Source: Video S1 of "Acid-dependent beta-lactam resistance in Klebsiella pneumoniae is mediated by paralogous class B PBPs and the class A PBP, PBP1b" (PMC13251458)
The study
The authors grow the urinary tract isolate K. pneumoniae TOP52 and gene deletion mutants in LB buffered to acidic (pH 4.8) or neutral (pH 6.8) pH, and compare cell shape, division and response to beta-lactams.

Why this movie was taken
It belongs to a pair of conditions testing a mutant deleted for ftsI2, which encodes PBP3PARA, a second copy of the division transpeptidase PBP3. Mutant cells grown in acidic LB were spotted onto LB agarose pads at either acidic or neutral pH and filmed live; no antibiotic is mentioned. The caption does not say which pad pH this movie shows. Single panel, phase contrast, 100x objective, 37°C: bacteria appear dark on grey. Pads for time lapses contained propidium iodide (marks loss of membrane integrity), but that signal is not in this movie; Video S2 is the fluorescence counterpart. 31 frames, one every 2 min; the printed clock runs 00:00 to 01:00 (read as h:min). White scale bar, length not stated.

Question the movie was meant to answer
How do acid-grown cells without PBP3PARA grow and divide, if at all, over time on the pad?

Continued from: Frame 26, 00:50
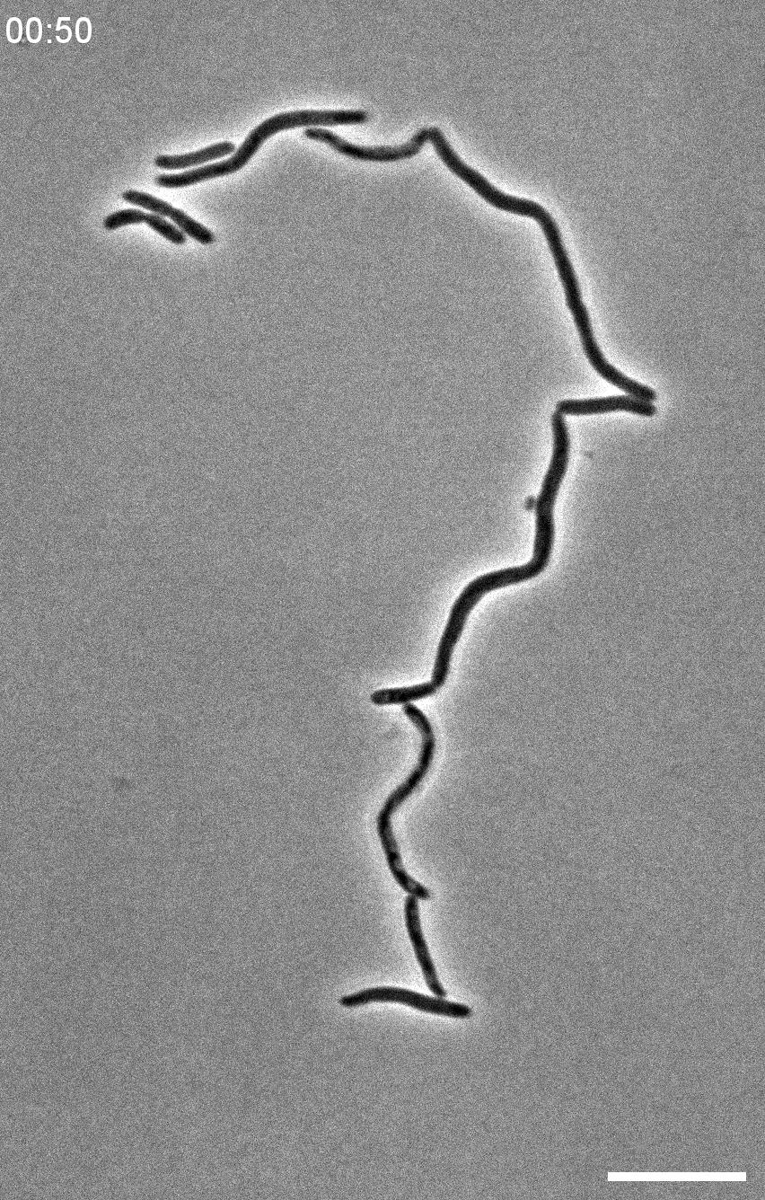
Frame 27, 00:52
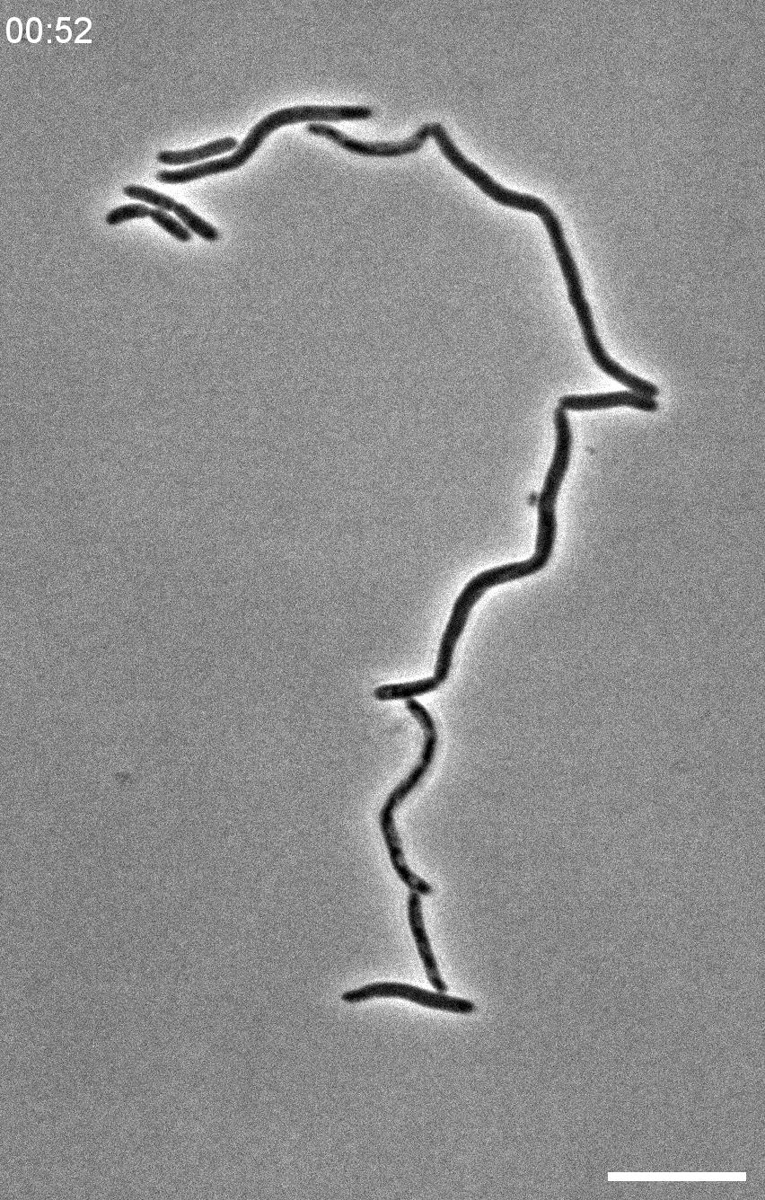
The growing cells keep elongating, and the free rod's lineage moves further into its second division. The daughters gain about 4–5%. The lower daughter's midcell waist deepens, about half an hour after the last division, and its halves stay joined; the upper daughter now shows a shallow notch near its middle. Both are probably building septa.

Below the lower hairpin, thin, gapped cytoplasm continues past a joint into the short unit beside the lowest cell. That unit had begun to take up propidium iodide at 00:50 (Video S2), from the pole facing the failed filament, so visible patchiness follows membrane leakage there too. The damage therefore involves at least three successive cells: the filament between the hairpins, the one below it and this short unit. The lowest cell, touching that unit, stays dark and full-width, so contact alone has not spread the failure.

The arm at the lower hairpin barely moves in 2 minutes, but its patchy tip fits the turgor loss already under way. The uppermost short unit stays paler than its growing neighbour, and the filament above the upper hairpin remains dark and arrested.

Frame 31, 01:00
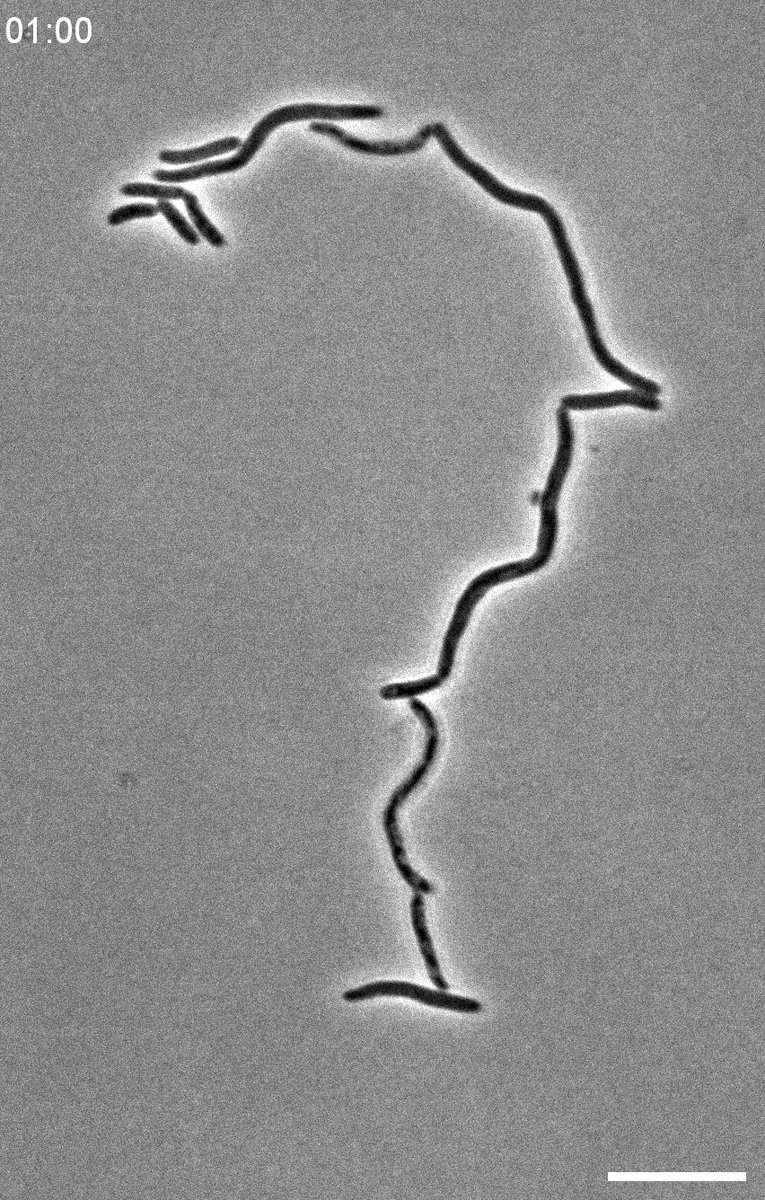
The free rod's lineage is now dividing a second time, about 40 minutes after its first division. The lower daughter's midcell waist becomes a near-break: the halves hinge apart, and by 01:00 their tips look slightly offset, so the septum is probably sealed and being split. The upper daughter, only shallowly notched at 00:52, folds progressively into a sharp midcell corner, which suggests an advanced septum, though its halves still touch. Because both daughters were born on the pad, this weakens my caveat that the machinery might have assembled before imaging. The remaining PBP3 probably supports repeated division in this lineage, though the undisclosed pad pH prevents extending that to acid.

The second upper unit gains about 7% and the lowest about 5%, without a clear constriction. The short unit above the lowest cell turns distinctly gapped, and at 01:00 it is as brightly stained with propidium iodide as the two filaments above it (Video S2). Failure has therefore passed through three neighbouring cells without visible bursting. The third upper unit stays pale but only weakly stained, whereas the filament above the upper hairpin stays arrested, dark and unstained. Arrest, slow leakage and full loss of membrane integrity are thus distinct outcomes here, perhaps reflecting different damage carried over from acidic culture.

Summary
Bacterial filaments form when sidewall synthesis continues but septation lags. This ΔftsI2 chain, shaped by acidic growth, begins with few junctions and long units between them. Most of it lengthens at first, buckling the chain and sliding neighbouring poles past each other. At 00:06 the second upper unit briefly draws its cytoplasm back from both poles, then recovers by 00:08. The free rod constricts by 00:14 and its daughters part by 00:22. Their lineage roughly triples in length over the hour and is dividing again by 01:00, one daughter more convincingly than the other. The second upper unit grows about 2.4-fold and the lowest about 1.9-fold without clear constriction.

The other units stop growing one after another by about 00:16, and the short unit above the lowest cell is among them, so length alone does not decide arrest. The third upper unit pales from about 00:22. From about 00:32 both filaments that meet at the lower hairpin retract; the lower one shortens by about 13% and turns patchy by 00:38. The short unit beyond it is gapped by 00:52. Propidium iodide imaging of the same field (Video S2) shows weak dye in the third unit from 00:10, dye at the facing tips of the lower hairpin at 00:30, both those filaments strongly stained at 00:40, and the short unit stained by 01:00. The filament above the upper hairpin is arrested but unstained. No cell visibly bursts.

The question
Partly answered. Cells without PBP3PARA elongate, but only one lineage clearly divides on the pad (00:14–00:22, then 00:46–01:00). Others elongate without dividing (second upper and lowest units, 00:00 against 01:00), and the rest arrest, several of them losing membrane integrity (00:30–01:00). Septation without PBP3PARA is therefore possible, probably through the remaining PBP3, but unreliable here. In the companion film (Video S3), presumably the same mutant on the other pad, filaments break up by repeated division into dozens of rods within the hour, and its fluorescence film (Video S4) shows no stained cells. That contrast suggests this movie is the acidic pad and that neutral pH relieves the defect, but the caption does not say so. In *Salmonella*, a related second PBP3 is active only in acid, whereas ordinary PBP3 could support division at both acidic and neutral pH when tested in *E. coli* (PMC5736910). Neither film shows wild type, and this one contains very few cells.

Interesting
1. The second upper unit grows 2.4-fold undivided while the nearby rod lineage divides, even after its poles cleared briefly at 00:06. Cells may differ in PBP3 activity or divisome assembly. I am confident of the difference, not the cause, and any link to the polar clearing is a guess. Tagged FtsZ and PBP3, with a fluorescent D-amino acid marking septal synthesis, would test it.

2. Leakage starts at the two facing poles of the lower hairpin, then enters the next unit from the pole touching a failed cell, while the lowest cell keeps growing. Poles built by a faulty septum could leak, or sister cells could inherit similar damage. The order is clear from Video S2 but the cause is a guess. More frequent propidium iodide frames, photobleaching of cytoplasmic GFP across junctions, and reduced illumination to exclude phototoxicity would help.

3. Daughters fold sharply at midcell before parting. The septum may split on one side first, or growth against the agarose may buckle a weak septum. Confidence is moderate for the folding, low for the mechanism. Membrane and wall dyes, softer pads and amidase mutants could separate these.

